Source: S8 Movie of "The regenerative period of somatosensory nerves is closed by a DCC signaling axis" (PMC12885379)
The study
The authors use a laser to cut the centrally-projecting axons of single dorsal root ganglia (DRG) in living, anaesthetised zebrafish larvae, film what follows, and test the role of the Netrin receptor DCC and of cAMP and Rac1. These axons normally run from the DRG to the spinal cord, entering at the dorsal root entry zone.

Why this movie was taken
It is part of a test of what DCC does in DRG cells themselves. The larva, 3 days post fertilization, carries one mutant copy of dcc (dcc+/-) and was injected as an embryo with UAS:dcc-tdTomato, so that sox10:Gal4 drives extra DCC in DRG cells. It was treated only with the vehicle, DMSO. LifeAct-GFP, driven by the same Gal4, labels filamentous actin; the movie is a single greyscale panel. The methods describe maximum projections of 40 µm stacks, one every 5 min. Filming starts 1 h after the cut and covers about 22 h; the printed clock starts at 00:00:00. A red open circle, added by the authors, marks the growth cone in the frames where it was tracked. Scale bar 10 µm.

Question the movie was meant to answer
In this larva, how do the position, shape and actin signal of the cut axon's growth cone change over time?

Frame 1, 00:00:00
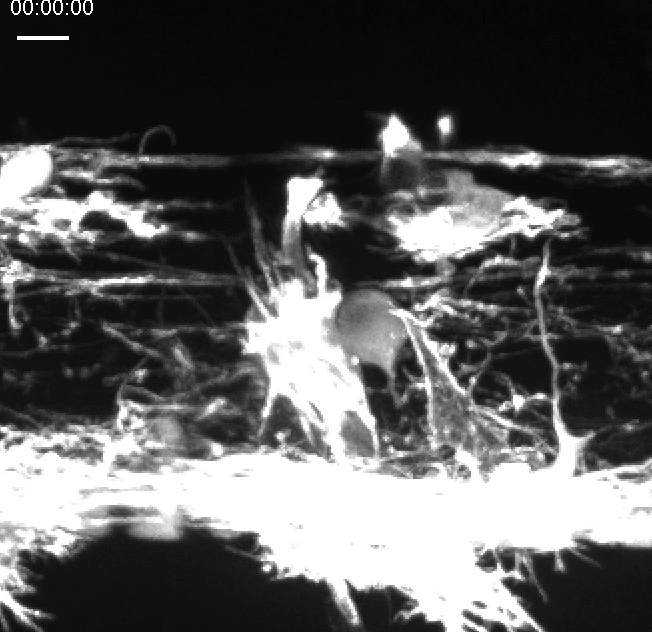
A sensory neuron of the dorsal root ganglion (DRG) sends one branch to the periphery and one into the spinal cord through the dorsal root entry zone. To re-enter after a cut, its central axon must rebuild a growth cone, whose filopodia and lamellipodia are driven by actin assembly, and must then navigate to the cord and invade it. DCC, a Netrin receptor, can steer axons and reach the actin machinery through Rac1 in other neurons. Here extra DCC is driven mosaically in sox10-lineage cells of a dcc+/- larva, with only vehicle added, so the test is whether DCC in those cells shapes regrowth.

About one hour after the cut, LifeAct reports actin-rich cells throughout the region. A central mass extends spiky, filopodia-like processes and a stalk with a blunt, bright end beside a dimmer, rounded cell body; this may include the injured ganglion and axon stump, but sox10-lineage glia could look similar. Long, thin processes probably belong to axons or glia along the cord. No author's circle marks a growth cone yet, so I cannot assign the cut tip. Much of the signal is saturated and the stack is projected, so neither actin amount nor entry into the cord can be judged here.

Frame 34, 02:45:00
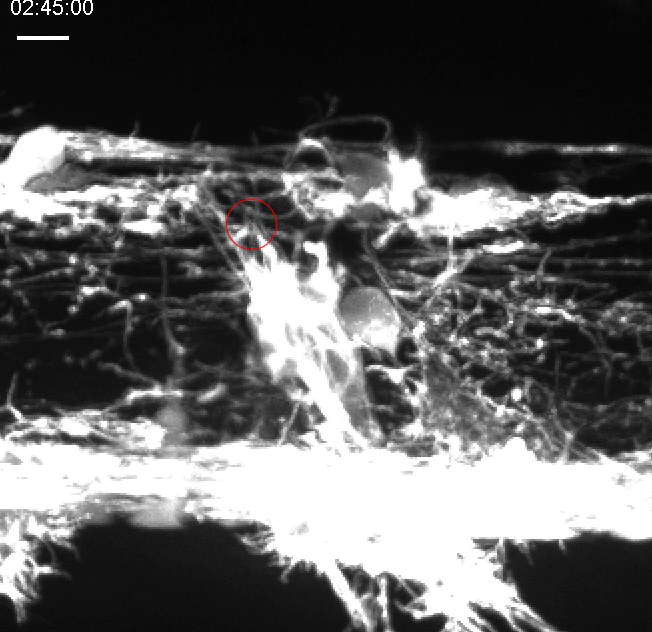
The injured ganglion passes from withdrawal to rebuilding a growth cone. The blunt, actin-rich stalk shortens by about 10 µm in the first 70 minutes, as expected of a stump drawing back, then persists as a stubby process; a retracting glial process would look alike. In other zebrafish larvae the cut central axon retracts to the DRG soma before growing again [PMC6996490]. The authors' circle first appears at 01:45, on a separate dorsal edge of the ganglion beside long, thin spikes, so the stalk is less likely to be the regrowing tip.

From there the circled tip gains about 5 µm by 02:45, having been a few micrometres further forward at 02:40. Its LifeAct signal changes from scattered puncta to a compact bright patch, strongest around 02:10-02:25, then to a few short filopodia-like spikes. This suggests actin is repeatedly assembled and dismantled as the tip explores, without a sustained invasive structure yet. Whether extra DCC contributes cannot be told from one larva.

To one side, a tall, thin process withdraws, so nearby sox10-lineage cells are remodelling too. Entry into the cord remains unresolved in projection.

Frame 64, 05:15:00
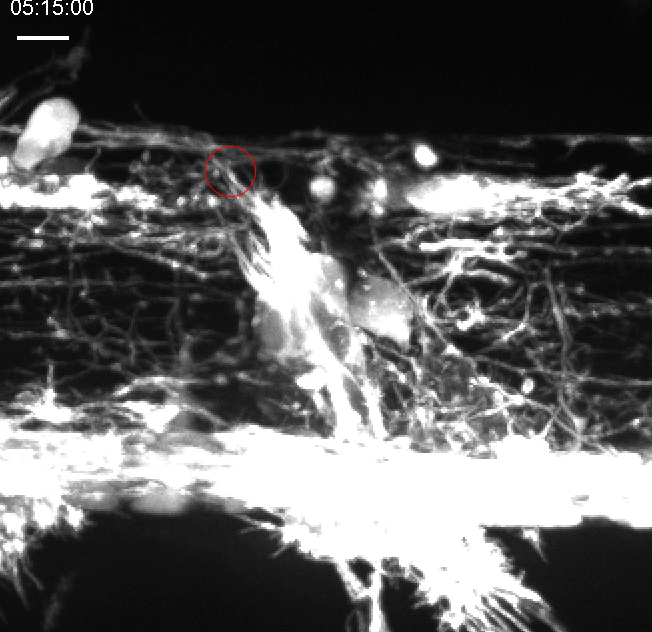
The regrowing central axon now makes net progress, in steps with a reversal. The authors' tracked tip holds until about 03:10 and moves roughly 7 µm dorsally by 03:35, when its LifeAct signal is a compact bright patch. It falls back a few micrometres by 04:00, stalls, then advances again by 04:50. The net gain is about 10 µm, slightly inflated by tissue drift. The tip then narrows into thin, straight actin-rich processes beside the dorsal longitudinal fibres. Filopodial assembly probably outpaces retraction in each advance, but this movie cannot tell whether the driven DCC contributes, and overlap with the fibres in projection does not prove entry.

The blunt process next to this tip thins to a spike by 04:35 and is gone by 04:50, so the ganglion loses one actin-rich protrusion as the tracked one lengthens.

Dorsal to the ganglion, a cluster of cells becomes separate bright spheres that shrink by 05:15, suggesting dying cells breaking up, though rounding or migration is possible. Nearby, thick branched processes reshape within 25 minutes, probably sox10-lineage glia.

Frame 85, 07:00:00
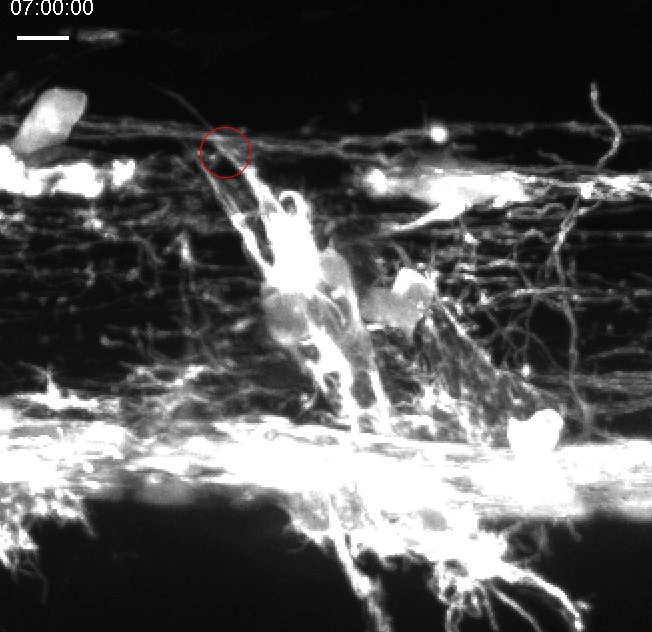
The regrowing axon now spends more effort probing than advancing. The authors' tracked tip holds until 05:50, drops back about 4-5 µm by 06:10, recovers by 06:25, slips again by 06:40 and is forward at 07:00. After allowing for slight dorsal drift, the net gain is only 2-3 µm. The growth cone has probably met tissue that its filopodia can explore but not yet push through. LifeAct at the tip stays in thin, straight bundles, and from about 05:55 fine spikes reach past the dorsal fibres, with no stable compact actin patch of the sort an invading tip might build. The broad brush behind resolves into a few parallel processes and a loop by 07:00. Projection still cannot show entry, nor can this larva show DCC's part.

My suggestion of dying cells stays open: one sphere dims away by about 05:30, leaving looped, dim processes in its place, consistent with engulfment or re-spreading, while another persists. The thick branched processes beside the ganglion thin out, and elsewhere a thin process extends about 7 µm beyond the dorsal edge between 06:40 and 07:00; its cell type is unclear.

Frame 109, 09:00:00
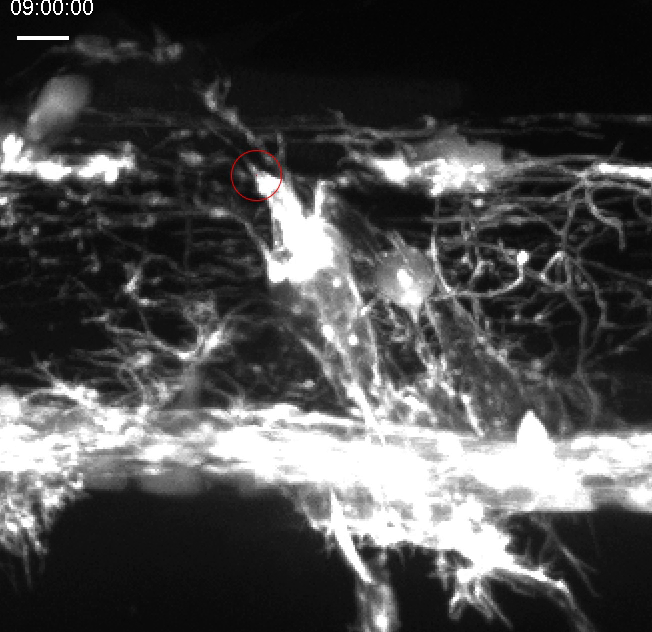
The regrowing axon loses ground, and its leading actin is rebuilt into a thicker, blunter tip. The tracked tip edges forward until 07:10, slips about 5 µm by 07:25 and recovers part of that by 07:40 as faint, straight processes; it falls back by 08:00, stalls, and withdraws again after 08:45. By 09:00 it lies about 7 µm behind its 07:00 position, slightly more relative to the dorsal fibres, which drift dorsally. LifeAct at the tip thickens from about 08:00, forks near 08:40 and is a compact bright end by 09:00. Contraction and failing adhesion probably outweigh filopodial growth, gathering actin into the stump. A compact patch is therefore not enough to show invasion. A thin, knobbed process now reaches beyond the circle past the dorsal fibres; whether it belongs to this axon or to glia is unclear, and projection cannot show entry.

Nearby, a rounded cell beside the ganglion grows short spikes, and a branched, probably glial cell elaborates its arbor. The thin dorsal process seen earlier withdraws, and the persisting sphere is gone by 08:20.

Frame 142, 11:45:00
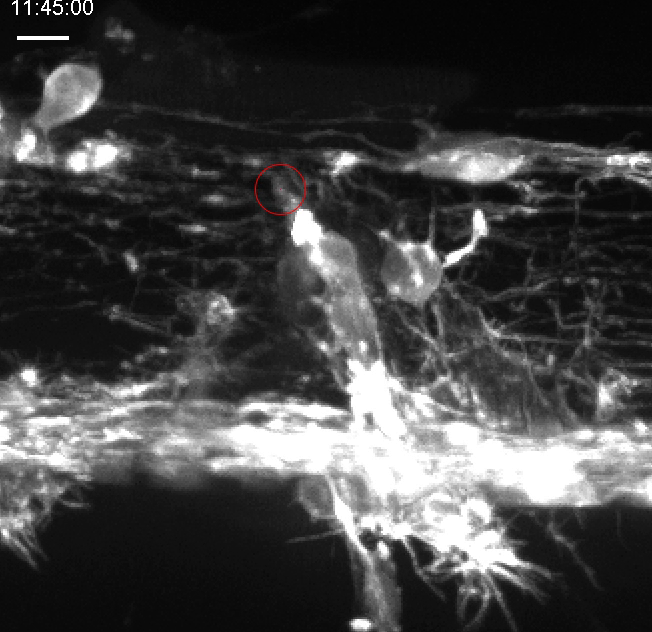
The regrowing axon makes one more probe, then withdraws to its ganglion. The authors' tracked growth cone advances about 10 µm by 09:25, so the blunt end at 09:00 was only a pause, but it loses about 14 µm by 10:20. It then hovers within about 3 µm, ending roughly 5 µm behind its 09:00 position and only about 6 µm from the ganglion's dorsal pole. In other zebrafish larvae, DRG axons that fail to re-enter the cord make a similar second retraction to the soma [PMC6996490]. The knobbed process beyond the tip is gone by 09:55, suggesting that it belonged to this axon.

As the tip withdraws, strong LifeAct signal fills the ganglion, gathers into rounded masses by 10:50 and fades over most of it by 11:20, revealing smooth, oblong cell bodies. By 11:45 a bright knob caps their dorsal pole behind a faint tip, with no sustained actin at the front that could drive invasion. Leading-edge actin has probably lost its stabilisation, though overlapping satellite glia could contribute to these masses.

The rounded cell alongside keeps fine spikes, and a thick, club-ended process comes down to its edge by 11:45, probably from a neighbour. Nearby branched arbors thin, while a cell along the dorsal fibres becomes spindle-shaped.

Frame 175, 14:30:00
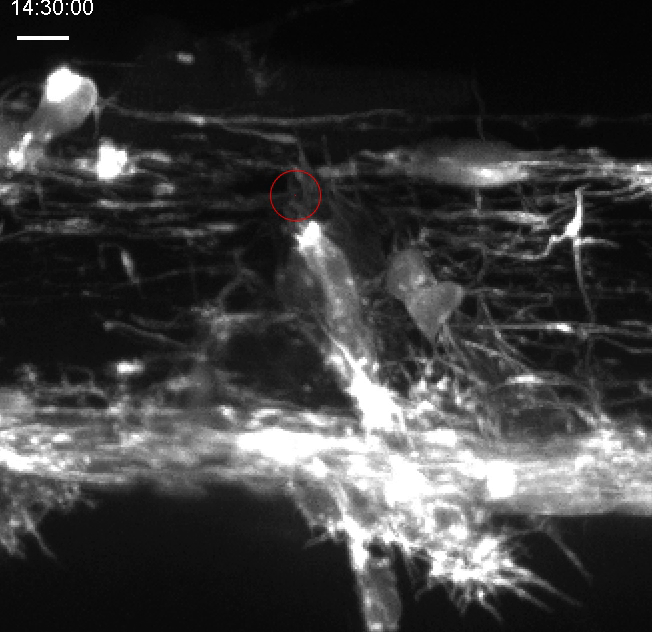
The axon, now drawn back to its ganglion, makes one strong but brief probe. The authors' tracked tip holds to 12:40 and drops about 5 µm by 13:10. LifeAct then forms a straight, bright spike that by 13:40 is about 15 µm long and crosses the dorsal fibres in projection, carrying the tip some 8 µm forward by 13:45. All of this is lost by 14:10, as the bundle shortens into a cap on the ganglion's dorsal pole, with faint actin ahead. The tip ends about 3 µm from its 11:45 position, partly from drift. The neuron can still assemble an actin bundle here, but the bundle is not maintained or does not grip well enough to pull an axon out. Strong actin at the tip lasts about 40 minutes, yet it sits in a shrinking cap rather than an advancing front. Entry remains unresolved in projection.

The rounded cell alongside divides. It becomes a sphere with an actin-rich cortex and thick spikes by 12:10, then two bodies joined by an intense actin bridge at 12:40 and 13:10, probably the contractile ring and its remnant; the bridge fades by 13:35, leaving adjacent daughters. A sox10-lineage glial progenitor is likely. The club-ended process that touched it separates at 11:50, so it was probably a neighbour's.

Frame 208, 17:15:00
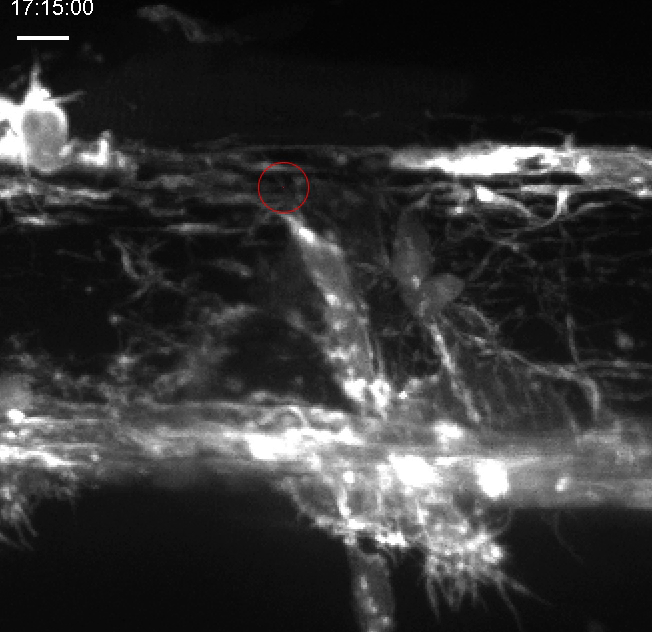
The axon stays stalled near its ganglion, and its tip now probes with very little actin. Apart from a dip of about 5 µm at 14:35, the tracked tip holds within about 2-3 µm until 15:50, advances roughly 5 µm by 16:20, pauses, then slips back 1-2 µm by 17:15; little is gained. A short, straight LifeAct spike at 15:00 fades by 15:50. The later advance occurs as faint threads, placing the tip 8-11 µm beyond the bright cap on the ganglion's dorsal pole, which barely moves. The tip probably extends thin protrusions without anchoring enough actin to rebuild an axon behind them. In the ganglion, LifeAct breaks into puncta. Projection still cannot show entry.

The two daughters alongside respread: dorsal spikes appear by 15:50, one elongates, and a ventral process about 19 µm long is clear by 17:15, supporting division. A branched cell nearby loses its dorsal arbor and withdraws ventrally by 16:20, then sends a long, thin process dorsally again by 17:00, so this is remodelling rather than loss. Along the dorsal fibres, the spindle-shaped cell gains bright parallel strands, perhaps oligodendrocyte-lineage wrapping, while another cell withdraws a long process and becomes spiky.

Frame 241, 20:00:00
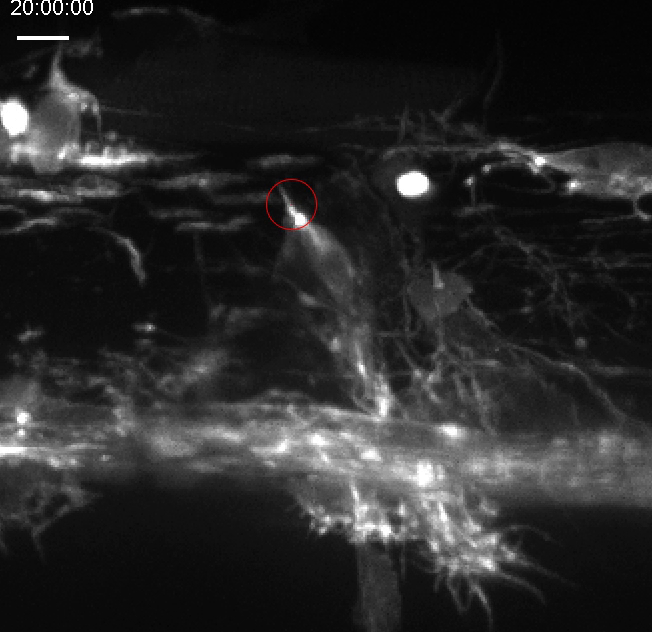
The axon collapses onto the ganglion again and repeatedly rebuilds actin there without sustained advance. The tracked tip holds to within about 1.5 µm until 18:10, then drops 3-4 µm by 18:40, ending about 2 µm from the ganglion's dorsal pole as LifeAct gathers into a compact bright cap. That cap fades by 19:05. The tip then shifts about 4 µm along the cord and back with little gain, while short spikes form at about 19:35-19:45 and shorten by 19:55. By 20:00 a bright knob carries a straight spike about 7 µm long toward the dorsal fibres. It still ends about 4 µm behind its 17:15 position. Actin can evidently still be assembled, but its force is probably not held by stable adhesion; projection cannot exclude brief entry.

The dorsal daughter alongside moves dorsally and dims, while the other keeps its place and replaces its single thick ventral process with finer, changing ones, as an exploring glial cell might. The bright spindle along the dorsal fibres shortens and rounds into an intense sphere by 19:40, leaving a dimmer cell body behind it. By 20:00 a sphere, probably the same one, overlies the dorsal daughter about 15 µm away. Such a jump in 5 minutes suggests shed debris, perhaps carried by an unlabelled phagocyte; microglia engulf neuronal debris in zebrafish cord [PMC4553390].

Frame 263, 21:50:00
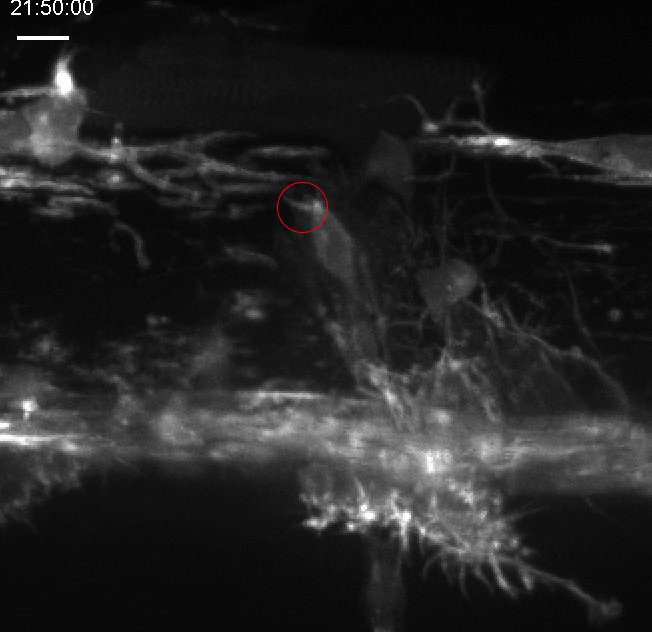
The axon ends the recording still held at its ganglion, unable to turn actin bursts into lasting advance. The tracked tip holds to within about 2-3 µm until 20:55, while LifeAct shortens from a spike into a compact cap on the dorsal pole at 20:35 that is gone by 20:55. A straight spike then carries the tip about 3 µm dorsally by 21:15. By 21:50 it has slipped back 3-4 µm, leaving a short spike turned along the cord, just ahead of a smooth, oval cell body. Actin assembly therefore persists almost 23 h after the cut, but it is probably poorly coupled to adhesion. Extra DCC has produced no sustained invasive structure here, although its expression in this axon is not shown and projection could hide brief entry.

The intense sphere dims where it overlies the dorsal daughter and is gone by 20:15, with no daughters or fragments. Uptake into an acidic compartment, which would quench GFP, could explain this; leaving the imaged depth could too. Ventral to the ganglion, spikes give way to one club-tipped process about 10 µm longer, perhaps a glial or peripheral protrusion. A dorsal cell's thick strands become finer and branched.

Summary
A DRG sensory neuron whose central axon is cut must rebuild an actin-driven growth cone, reach the dorsal root entry zone and invade the cord. Here LifeAct reports filamentous actin in the neuron and its sox10-lineage neighbours. The tracked tip appears at the ganglion's dorsal edge at 01:45 and advances in steps with reversals, gaining about 14 µm by 05:15 as straight, filopodia-like bundles beside the dorsal fibres. It then probes with little gain to 07:00, loses about 7 µm by 09:00 and makes a final strong reach by 09:25. By 10:20 it has withdrawn about 14 µm to the ganglion, while LifeAct fills the ganglion, gathers into masses and fades by 11:20. Such a second retraction to the soma follows failed re-entry in other zebrafish DRG axons [PMC6996490]. For the remaining eleven hours or so the tip stays within about 11 µm of the ganglion's dorsal pole, building brief spikes and caps (13:40, 18:40, 20:00, 20:35) that do not rebuild an axon. Assembly thus persists, but probably without the adhesion or stabilisation needed to hold its force. Nearby glia-like cells divide, remodel and perhaps shed debris.

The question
The movie answers this partly. Position is clear: the growth cone advances to 05:15, probes to 07:00, collapses between 09:25 and 10:20, then hovers. Relative to the drifting tissue it ends about 15-17 µm from its 05:15 place and about 5 µm ventral to where it was first tracked. Shape alternates between straight spikes (05:15, 13:40, 20:00) and blunt caps or knobs (09:00, 18:40, 20:35). Actin rises in bursts; after 05:15 those in the tip last from about 5 to 40 min, with no lasting patch at the front. Its amount is less certain, because early frames saturate and the field later loses more than half its signal, perhaps partly by bleaching. Projection cannot exclude brief entry. Single companion larvae differ: a vehicle-treated non-mutant tip withdraws over about 11 h almost to its start, a dcc+/- tip without added DCC ends about 11 µm beyond its start, and a tip with DCC driven in an animal with no dcc mutation listed ends about 19 µm beyond. The loss of axon here could therefore reflect restored DCC in a dcc+/- larva, but one animal each cannot show it.

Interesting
1. As the axon collapses, LifeAct surges in the ganglion (10:20–10:50) and then fades. This could reflect actin withdrawn with the axon, contraction of the soma, or satellite glia. Moderately sure of the surge, unsure of the cell, since signals overlap and saturate. Single-neuron membrane labelling with a myosin II reporter, with and without blebbistatin, would test it.

2. A rounded cell beside the ganglion divides (12:10–13:35), and its daughters respread by 17:15 with changing processes. An injury-responsive glial progenitor is possible. Confident of division, unsure of identity or cause. Nuclear and glial-lineage reporters, comparing cut and uncut ganglia, would tell.

3. Compact actin caps precede loss or stalling as well as advance: one accompanies the 03:35 advance, but those at 09:00, 18:40 and 20:35 bring no lasting gain. In earlier work, actin concentrations lasted about 26 min in regenerating axons against about 40 min during developmental entry [PMC6996490]. The 13:45–14:20 signal here lasts as long yet accompanies retreat to the ganglion, so place and anchorage may matter as well as duration. Moderately sure, from few events. Faster single-plane imaging with an adhesion marker, scored across many axons, would separate these.

